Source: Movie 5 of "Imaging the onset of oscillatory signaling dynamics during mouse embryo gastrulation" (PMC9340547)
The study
The authors culture mouse embryos on a light-sheet microscope from gastrulation to early somite stages and film reporters of the segmentation clock gene Lfng, a Notch target. They also test what Notch signalling does at these stages.

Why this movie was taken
It is part of the basic description of Lfng reporter activity in embryos without drug treatment or Notch-pathway mutation. One living embryo carrying the LuVeLu transgene is filmed from the late streak stage onwards. LuVeLu is a Venus fluorescent reporter driven by Lfng regulatory sequence (shown blue/cyan; brighter means more reporter). There is no nuclear marker. Each view is a maximum intensity projection: posterior (top left), left side (top right), distal (bottom left); the bottom right is empty. The distorted embryo shape in the first few frames is an artefact of re-orientating the image stack. The printed clock (h:min) runs from 00:00 to 21:00, roughly 15 min per distinct image (estimated from the frame count). Scale bar 200 µm.

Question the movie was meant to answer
Where is the Lfng reporter active in the embryo, and how does its activity change in space and time over these stages?

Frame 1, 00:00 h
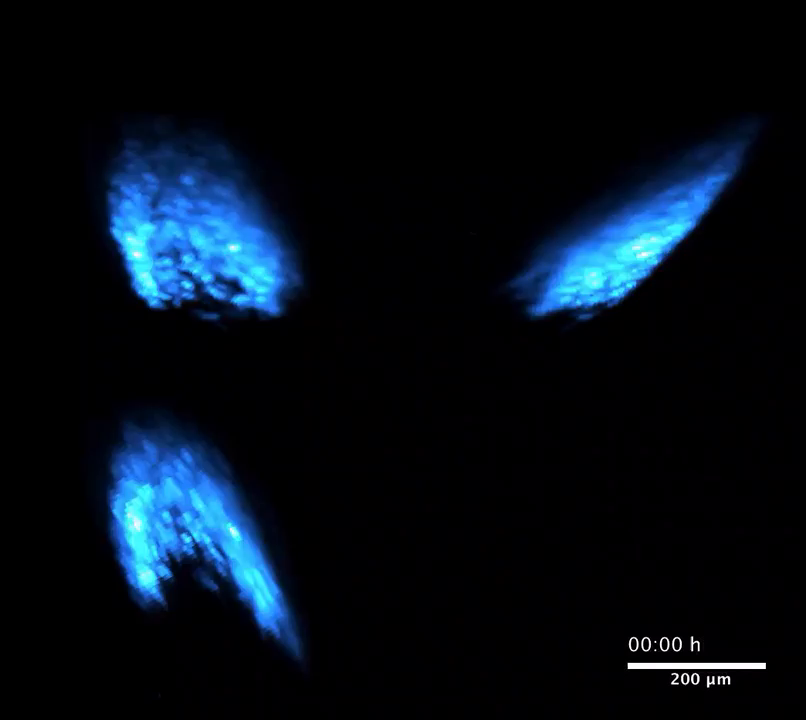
At the late streak stage, the mouse embryo is a cup of epiblast with the primitive streak along its posterior side. Epiblast cells enter the streak, lose their epithelial character and leave as mesoderm that spreads around both flanks; the node forms at the streak's distal tip. Later, paraxial mesoderm segments into somites under a clock of about two hours, in which Notch activates Lfng and the Lfng glycosyltransferase feeds back on Notch. LuVeLu reports this transcription through Venus, which in the published design is made unstable so that brightness can fall as well as rise. The movie asks whether Lfng is active before somites exist, and whether its activity is steady, pulsed or travelling.

Lfng is already on here. Reporter-positive cells fill a broad posterior domain that fades proximally, and in the distal view they form a horseshoe, with two strong lateral arms flanking a dim distal midline. The arms are probably streak and newly emerged mesoderm, and the gap probably the node and midline region, although projection cannot separate the germ layers and silent tissue is invisible. Neighbouring cells differ in brightness, so expression is uneven. One time point cannot reveal oscillation, and the stretched outline is the re-orientation artefact.

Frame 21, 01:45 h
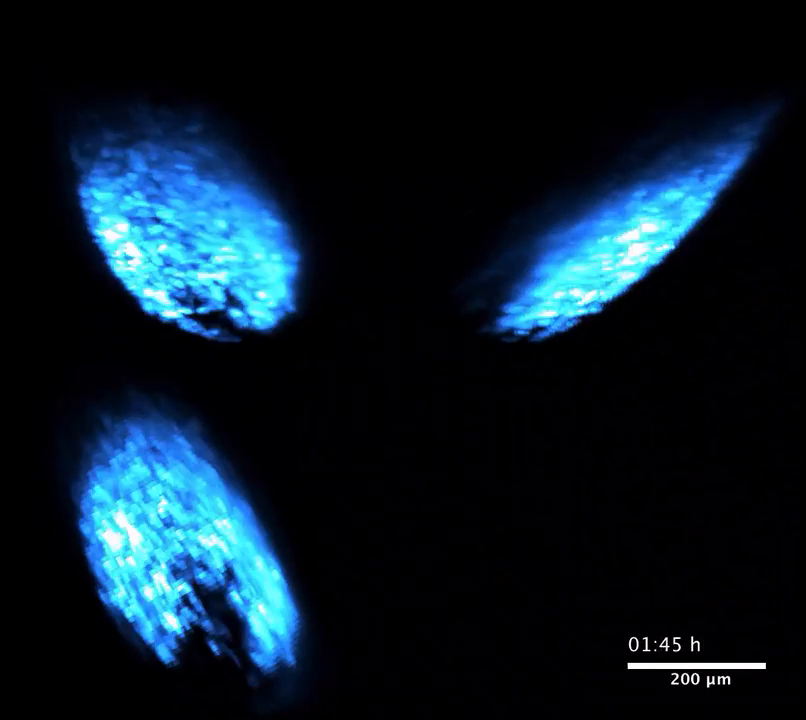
The posterior tissue keeps Lfng switched on and strengthens it everywhere at once: LuVeLu climbs steadily on both flanks, around the streak and toward the proximal edge, and more reporter-positive cells occupy the territory between the arms, so the horseshoe is fuller although its distal midline stays mostly dark, with only scattered positive cells. Probably more Venus accumulates per cell while ingression through the streak adds reporter-positive mesoderm, stacking more cells along each line of sight. The apparent widening is weak evidence of growth, because much of it appears abruptly between about 01:15 and 01:30, as the re-orientation distortion relaxes.

The cells show no shared off phase and no travelling band in 1 h 45 min, nearly one cycle of the later somite clock, and almost none of the signal is saturated, so a fall would have shown. Brightness remains mottled from cell to cell, but the common upward trend fits a tissue-wide ramp, or the rising side of a slow pulse, better than steady or unsynchronised expression. Weak fast pulses blurred by lingering Venus and projection remain possible.

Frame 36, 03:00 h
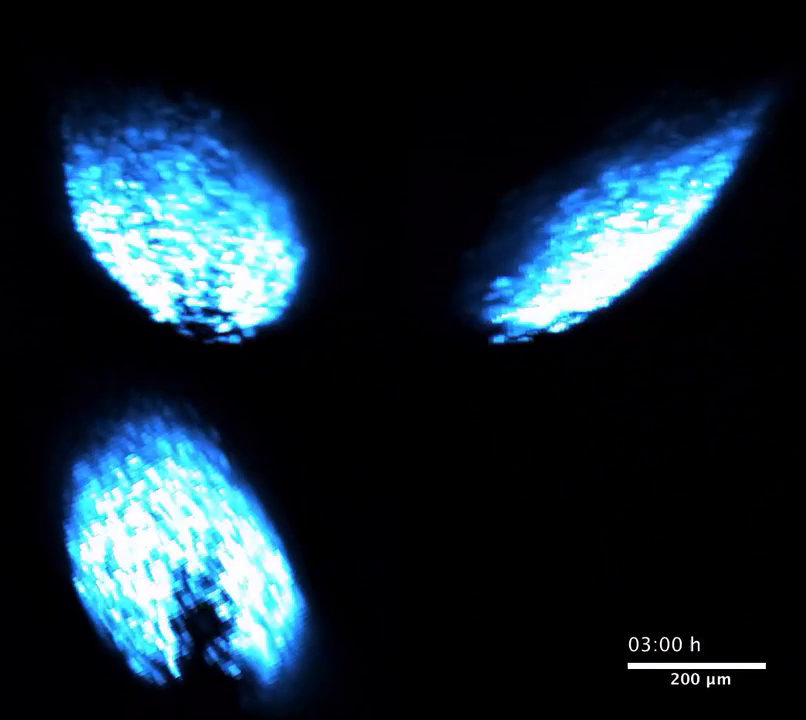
The posterior tissue raises its Lfng reporter output together: LuVeLu climbs smoothly, at a roughly constant rate, on both flanks and across the tissue joining them, and by 03:00 many cell-sized patches, about one seventh of the reporter-positive area, are saturated. Proximal cells brighten about as much, so the whole distal-to-proximal gradient lifts without steepening. Venus is probably accumulating because Lfng transcription outpaces reporter loss. Newly ingressed mesoderm may add to it, but a rise in every region at once favours higher output per cell. What drives it is not reported here: Notch input or the streak's own signals could do so.

The distal midline stays largely silent, though positive cells edge the gap and speckle it, making it look shorter. Projection cannot tell whether cells entered or switched on there.

The dimmer flank has nearly caught up, so this is a coordinated change. It could be the upstroke of a slow, tissue-wide pulse or a sustained ramp; only a later fall would separate them. No band travels across the tissue, and too little is saturated before about 02:30 for one to be missed easily.

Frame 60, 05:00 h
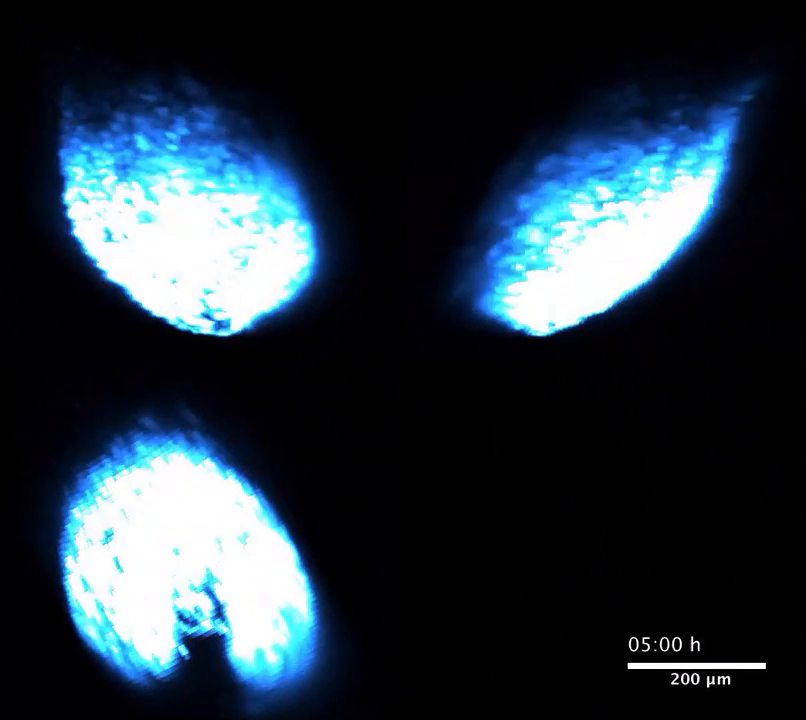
The posterior tissue keeps driving Lfng upward, fastest until about 03:45 and then more slowly. LuVeLu's saturated area grows from about one seventh of the reporter-positive tissue to nearly half, until cells around the streak and both flanks form an almost continuous saturated sheet. Proximal posterior cells follow at a lower level, rising until about 04:45 and then levelling off, so the gradient survives and the border between strong and weak tissue looks sharp partly because the strong side is clipped. The streak signals that permit Lfng expression may be strongest distally; tissue movement could also contribute.

The midline gap persists as a narrower notch. Positive cells cluster at its posterior end while its anterior end empties, as if the edges are closing around a silent node or midline population, although movement and switching on remain inseparable. The weaker flank territory looks broader, probably from mesoderm spreading.

No region has fallen in five hours, more than two somite-clock cycles. Saturation could hide cycling in the brightest cells, but proximal cells that never saturate also rise in a single smooth sweep, which favours one slow ramp or pulse over a synchronous two-hour rhythm.

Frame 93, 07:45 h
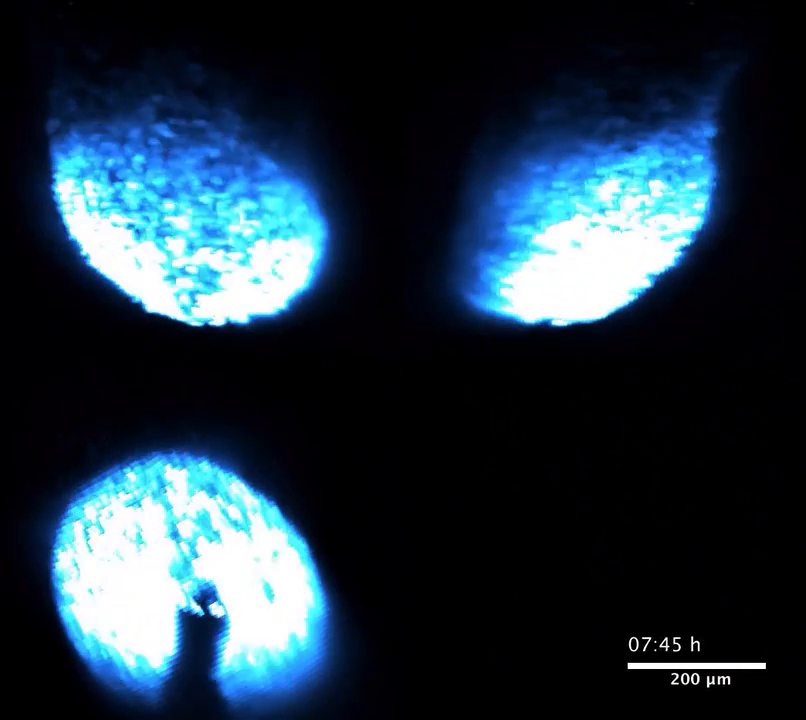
The posterior tissue now turns Lfng reporter output down for the first time, beginning proximally and spreading distally. LuVeLu in the proximal posterior tissue slips from about 06:00, the tissue around the streak becomes mottled from about 06:45, and dimming extends distally and sideways through 07:45. The flanks beside the distal midline remain saturated, so one continuous sheet resolves into two bright lateral domains, probably mesoderm that has left the streak.

Because Venus is unstable, this loss probably means reduced Lfng transcription in and near the streak; replacement by dimmer ingressing cells could contribute. The order is only partly secure, because clipped flank cells could be losing reporter before they look dimmer. The fall weakens my sustained-ramp reading: it could be the trailing edge of a slow pulse ending first in proximal posterior tissue, or permanent restriction to the flanks. Posterior re-brightening would show that the tissue can still cycle.

The silent midline lengthens into a clean, straight slit, with a few bright cells at its posterior end. This fits extending node-derived axial tissue better than my earlier idea of edges closing over it.

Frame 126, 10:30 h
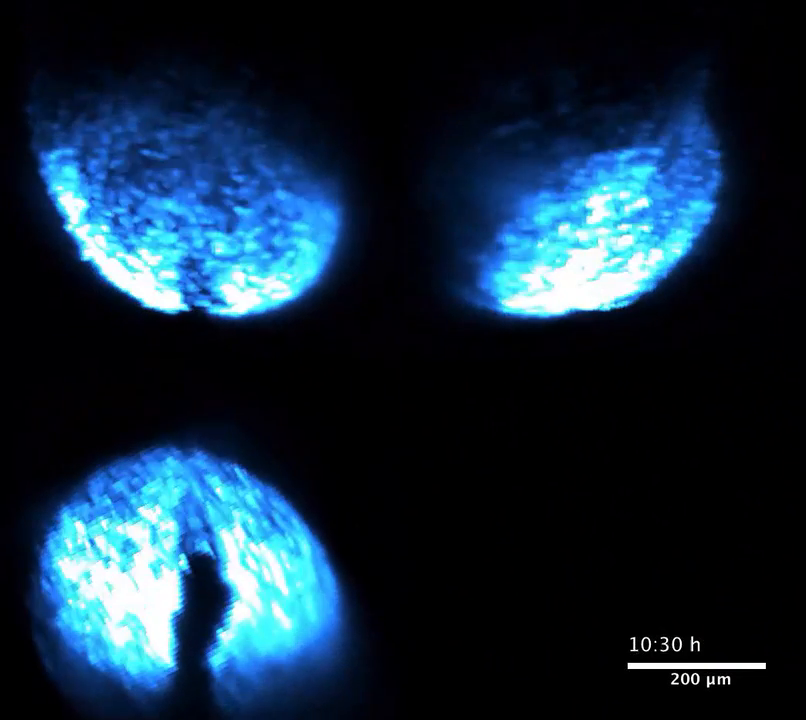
The posterior tissue finishes its large fall and then gives a first, faint second rise of Lfng output. LuVeLu drops fastest from 07:45, now on the flanks too, and bottoms at about 08:45 to 09:15. From there the tissue around the streak and the mesoderm on both flanks brighten slightly together, peaking near 10:00 to 10:30, and by 10:30 the streak region and proximal posterior tissue are already dimming again. Reduced transcription with Venus turnover is the likely cause of the fall. A loss that reverses even around the streak argues against permanent restriction to the flanks and closes one slow pulse, roughly nine hours from the first frame to this low.

The second rise is only about a tenth of the local signal and nearly simultaneous from posterior to anterior, with a lag of about 20 minutes, so it looks like a weak, almost synchronous cycle; one rise cannot establish a rhythm. One flank falls further than the other, perhaps from an offset in timing or from viewing depth.

The silent midline extends posteriorly by roughly 80 µm and bulges, as expected if the node regresses along the streak and leaves axial tissue behind. Bright cells ride at its posterior tip until about 10:00, then mostly fade or leave.

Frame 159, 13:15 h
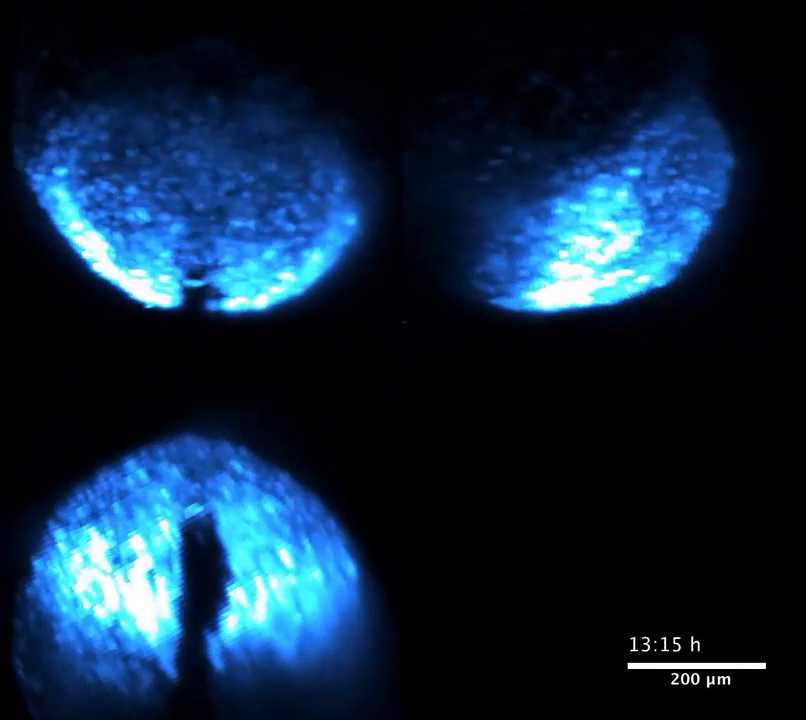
The posterior mesoderm runs a second fall and recovery of Lfng output, and this one moves from the streak outward, which supports a travelling cycle. LuVeLu falls to a low around the streak near 11:30 and on the flanks by 11:45 to 12:00. The streak region rebounds first, peaking near 12:15, cells flanking the posterior end of the silent midline follow near 12:30 to 12:45, and mesoderm farther anterior peaks about 13:00 to 13:15, when the streak region is already dim again. These lows follow those near 09:00 by about 2½ to 2¾ h, somewhat longer than the later somite clock. Neighbours peaking in sequence within an hour suggest staggered transcription; cell movement could contribute.

Reporter output also falls in the most anterior mesoderm, leaving an oblique band on the flank between dimmer tissue on both sides. These cells may be approaching segmentation, although without a nuclear marker a somite boundary would be hard to see. Proximal posterior tissue stays weak, so the pulsing adds to a lasting regional decline.

The silent midline extends about 50 µm further posteriorly, consistent with continued node regression.

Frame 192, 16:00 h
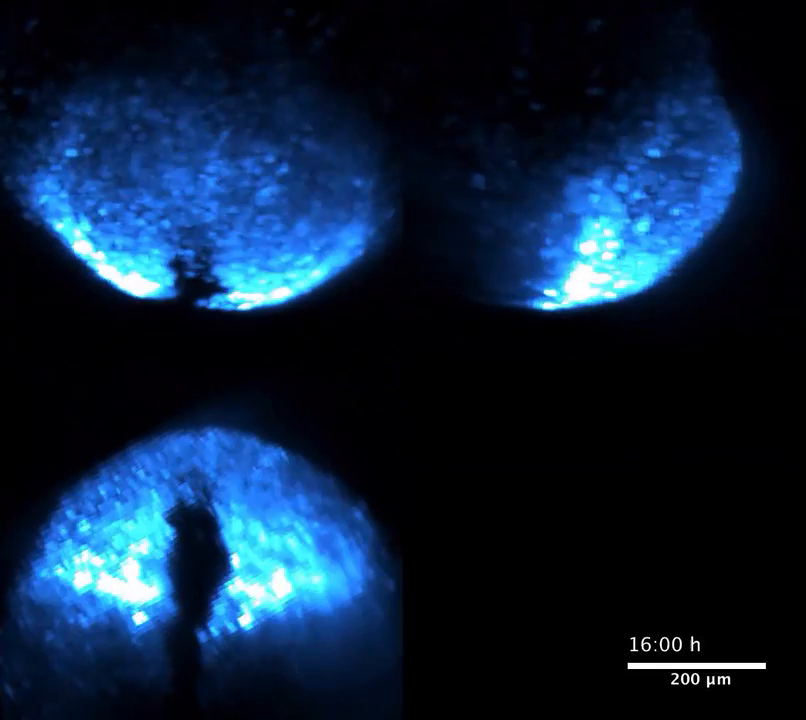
The posterior mesoderm runs a third fall and recovery of Lfng output, again as a phase that travels anteriorly and now stands out more clearly. LuVeLu is lowest around the streak near 13:30, beside the posterior midline near 14:00 to 14:15 and farther anterior near 14:30. The same order holds for the rise: the streak region peaks near 14:45 and is fading by 15:15, while cells farther anterior brighten until 15:45 to 16:00 and approach the existing band. In projection the crest moves at roughly 100 µm per hour or more. At any one place the lows are now about 2 to 2½ h apart, close to the later somite clock. Because posterior cells brighten and dim within about two hours, sequential transcription explains this better than migration alone.

Meanwhile the earlier bright domain narrows from both sides into a short transverse stripe on each flank, with its anterior limit sharpening as anterior mesoderm loses reporter. In later presomitic mesoderm, Lfng waves slow and narrow anteriorly before segmentation; these stripes probably do the same, though clefts between somites cannot be judged without a nuclear marker.

The silent midline keeps a narrow anterior track and a broader, node-like posterior bulb, which widens but shifts only about 20 to 30 µm.

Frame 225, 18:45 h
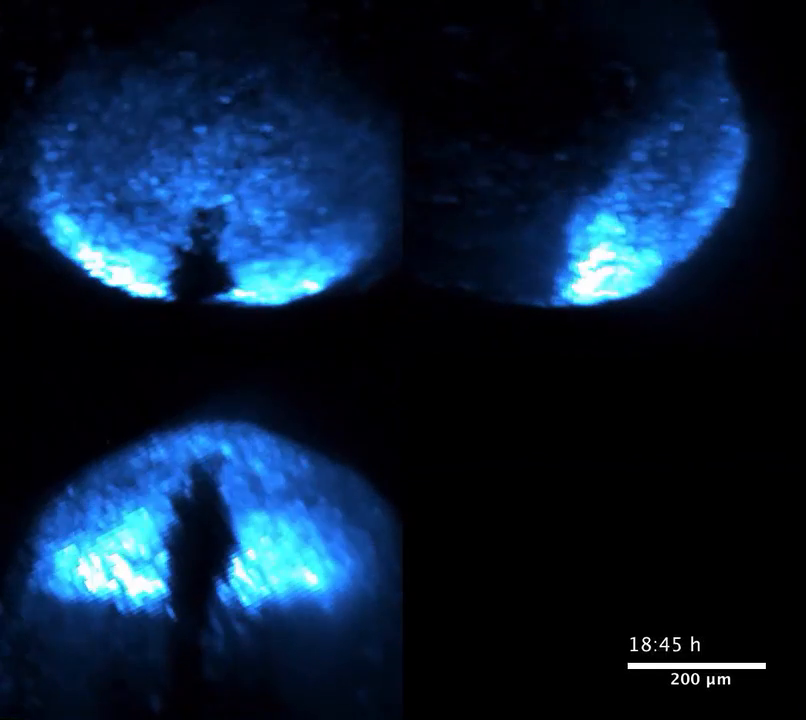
The posterior mesoderm runs a fourth cycle of Lfng output, and this wave can be followed from streak to stripe. LuVeLu is low around the streak at 16:00, rises there to a peak near 17:00 to 17:15 and fades from 17:30, reaching a new low by about 18:15. Mesoderm beside the posterior midline peaks near 17:45, and by 18:45 the crest reaches the older stripe on each flank and widens it. In projection the crest covers about 150 µm in two to two and a half hours, roughly 60 µm per hour and about half the speed of the previous wave, so the delay between streak and anterior mesoderm is growing. The lows are still spaced about 2¼ to 2½ h apart. The streak region dims as its anterior neighbours brighten, so staggered transcription explains the wave better than migrating bright cells.

The older stripe is narrowest around 17:30 to 18:15, with a sharp anterior border that shifts posteriorly by roughly 25 µm as the last bright cells ahead of it fade. Anterior cells are probably leaving the oscillating state before segmentation, which this movie, lacking a nuclear marker, cannot show.

The silent midline lengthens posteriorly by about 50 µm and its bulb tapers, consistent with continued node regression.

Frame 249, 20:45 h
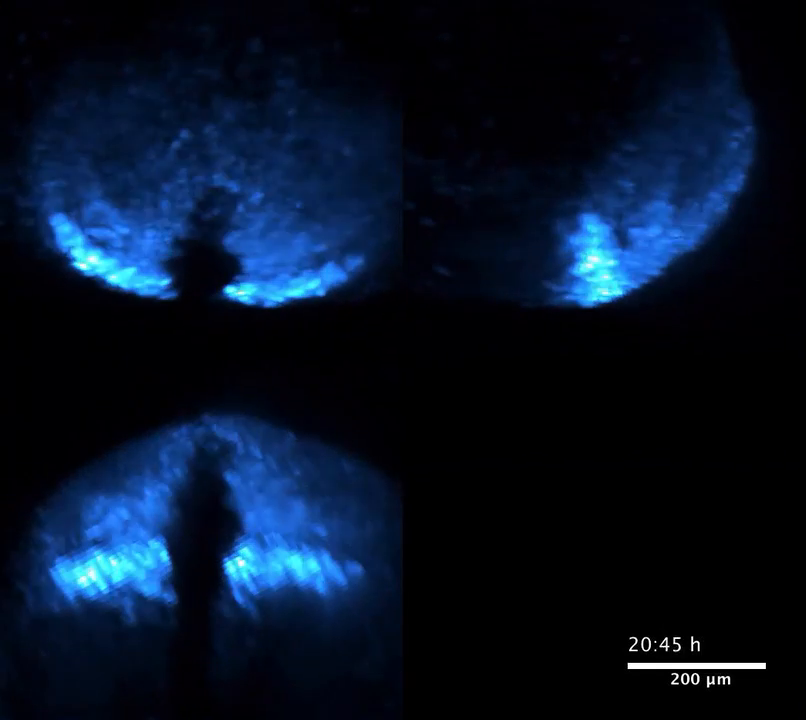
The posterior mesoderm sends out a fifth Lfng wave while the fourth condenses into a stripe on each flank. The streak region raises LuVeLu again from its low near 18:15 to a peak at 19:00 to 19:15, and mesoderm beside the posterior midline follows by 19:45 to 20:00, most clearly on one flank. The streak region then fades, leaving a weaker band behind each stripe by 20:45.

Each stripe narrows from roughly 125 to 60–70 µm, mostly before 20:00. Its rear advances by about 45 µm while its anterior border retreats only 10 to 20 µm. Cells at the rear probably stop transcribing Lfng and clear Venus while anterior cells stay on longer, as in later presomitic mesoderm. The dim gap between stripe and new band supports successive waves.

From about 19:30 a general dimming is laid over the waves: proximal tissue and the old anterior territory fade along with streak and stripe. Bleaching, a shift in viewing depth or failing health of the cultured embryo could each contribute, so the low streak signal at 20:45 cannot be dated as a clock trough. No somite boundary can be judged without a nuclear marker.

The silent midline reaches about 35 to 40 µm further posteriorly, and its bulb is round again rather than tapering.

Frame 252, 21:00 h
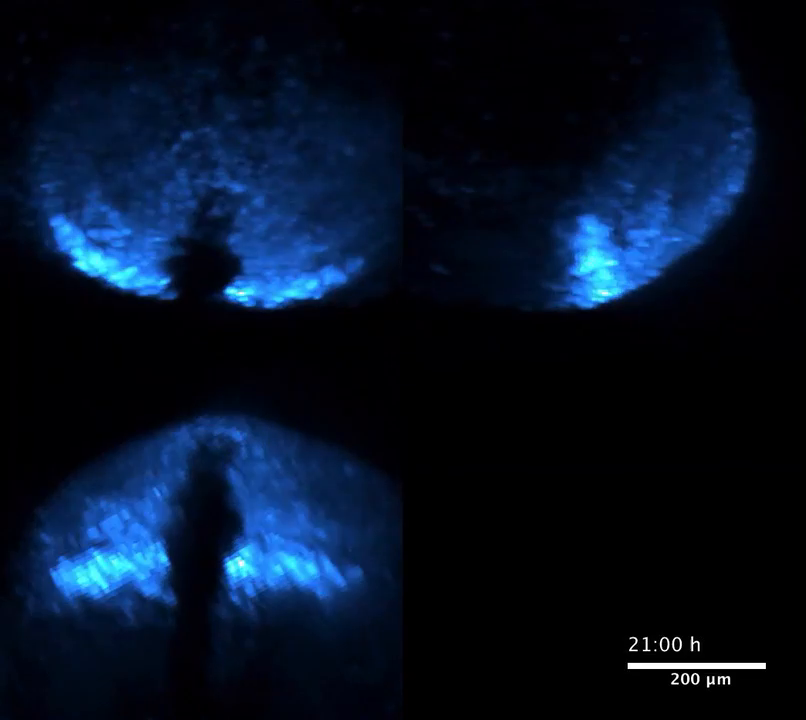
The posterior mesoderm carries its fifth Lfng wave barely any farther in these last 15 minutes, against a general loss of reporter. Cells in the dim gap just behind each stripe hold their LuVeLu level, while the band behind them loses about 15% and the stripes about 7%. An unequal loss, with the gap holding while the tissue behind it fades, fits a crest that moves anteriorly as Venus turns over behind it, but one time step during whole-tissue dimming is thin evidence. The stripes do not shift. A few cells arching over the posterior end of the silent midline look brighter, too few to call a sixth rise.

Across the movie, Lfng is active in posterior tissue first as one broad, slow pulse, nearly saturated at its height and gone by about 09:00, then as a faint, almost synchronous cycle near 10:00 and four clearer waves about 2¼ to 2½ h apart that run from the streak region into flank mesoderm and narrow into stripes. The probable node and axial midline stay largely silent. Saturation could have hidden cycling only at the height of the pulse, somite boundaries cannot be seen without a nuclear marker, and the role of Notch is untested here.

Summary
In the late streak mouse embryo, epiblast cells pass through the primitive streak and spread along the flanks as mesoderm. LuVeLu shows that posterior tissue, probably streak and mesoderm, already transcribes Lfng at 00:00. Reporter output climbs steadily and everywhere together until about 05:00 and stays near its maximum until about 06:00. It then falls, first in proximal posterior tissue, then around the streak and on the flanks, to a low near 09:00. This is one slow pulse.

Five weaker rises follow in the streak region, near 10:00, 12:15, 14:45, 17:00 and 19:15. The first is faint and almost synchronous. From 12:15 each travels from the streak region into flank mesoderm, and the fourth crest crosses the tissue at roughly half the speed of the third. The waves narrow into a transverse stripe on each side (18:45, 21:00). Neighbours brighten in sequence while cells behind them dim, so staggered transcription with Venus turnover explains this better than cell migration. Meanwhile a silent midline, probably node and axial tissue, extends posteriorly, consistent with node regression.

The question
The Lfng reporter is active in posterior tissue around the streak and in flank mesoderm, fading proximally and largely absent from the distal midline (00:00, 05:00). Activity changes from a broad, strong pulse to repeated posterior-to-anterior waves about 2¼ to 2½ h apart, ending in paired stripes (10:30, 18:45, 21:00).

The movie answers the question well for the regional pattern, the pulse and the waves. Saturation could hide cycling only at the height of the pulse: little is clipped before about 02:30, and proximal cells that never saturate show a single smooth rise and fall. Projection without a nuclear marker leaves germ layers, cell tracks and somite boundaries unresolved, a general dimming from about 19:30 blurs the last wave, and this is one embryo.

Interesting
1. Reporter output is far higher in the pulse (05:00) than in the waves. Lfng may be switched on by two different inputs, first the streak environment and later the clock. The paper's companion movies of DAPT-treated and RBPjκ-mutant embryos also show the broad early domain, so the pulse may not need canonical Notch signalling. Confidence is moderate for the pulse, low for its cause. Unsaturated imaging with single-cell tracking, and intronic Lfng in situ hybridisation at staged times, would test this.

2. The first cycle is nearly synchronous and later waves take longer to cross the tissue. Waves that slow toward the front are usually explained by oscillations slowing as cells mature (zebrafish, PMC11643631), so a growing delay may mean that the mesoderm is only now acquiring that gradient. Confidence is moderate, because distances are projected on a curved surface. Tracking the phase of single cells would test it.

3. The stripe's anterior border sharpens and, late in the movie, shifts little while its rear is remodelled. It may mark where cells leave oscillation, ahead of segmentation: in a companion movie with a nuclear marker, clefts appear just anterior to such a stripe, and the silent bulb coincides with the node pit. Confidence is moderate. Co-imaging with Mesp2 would test it, as would altering FGF or Wnt signalling to shift the border.

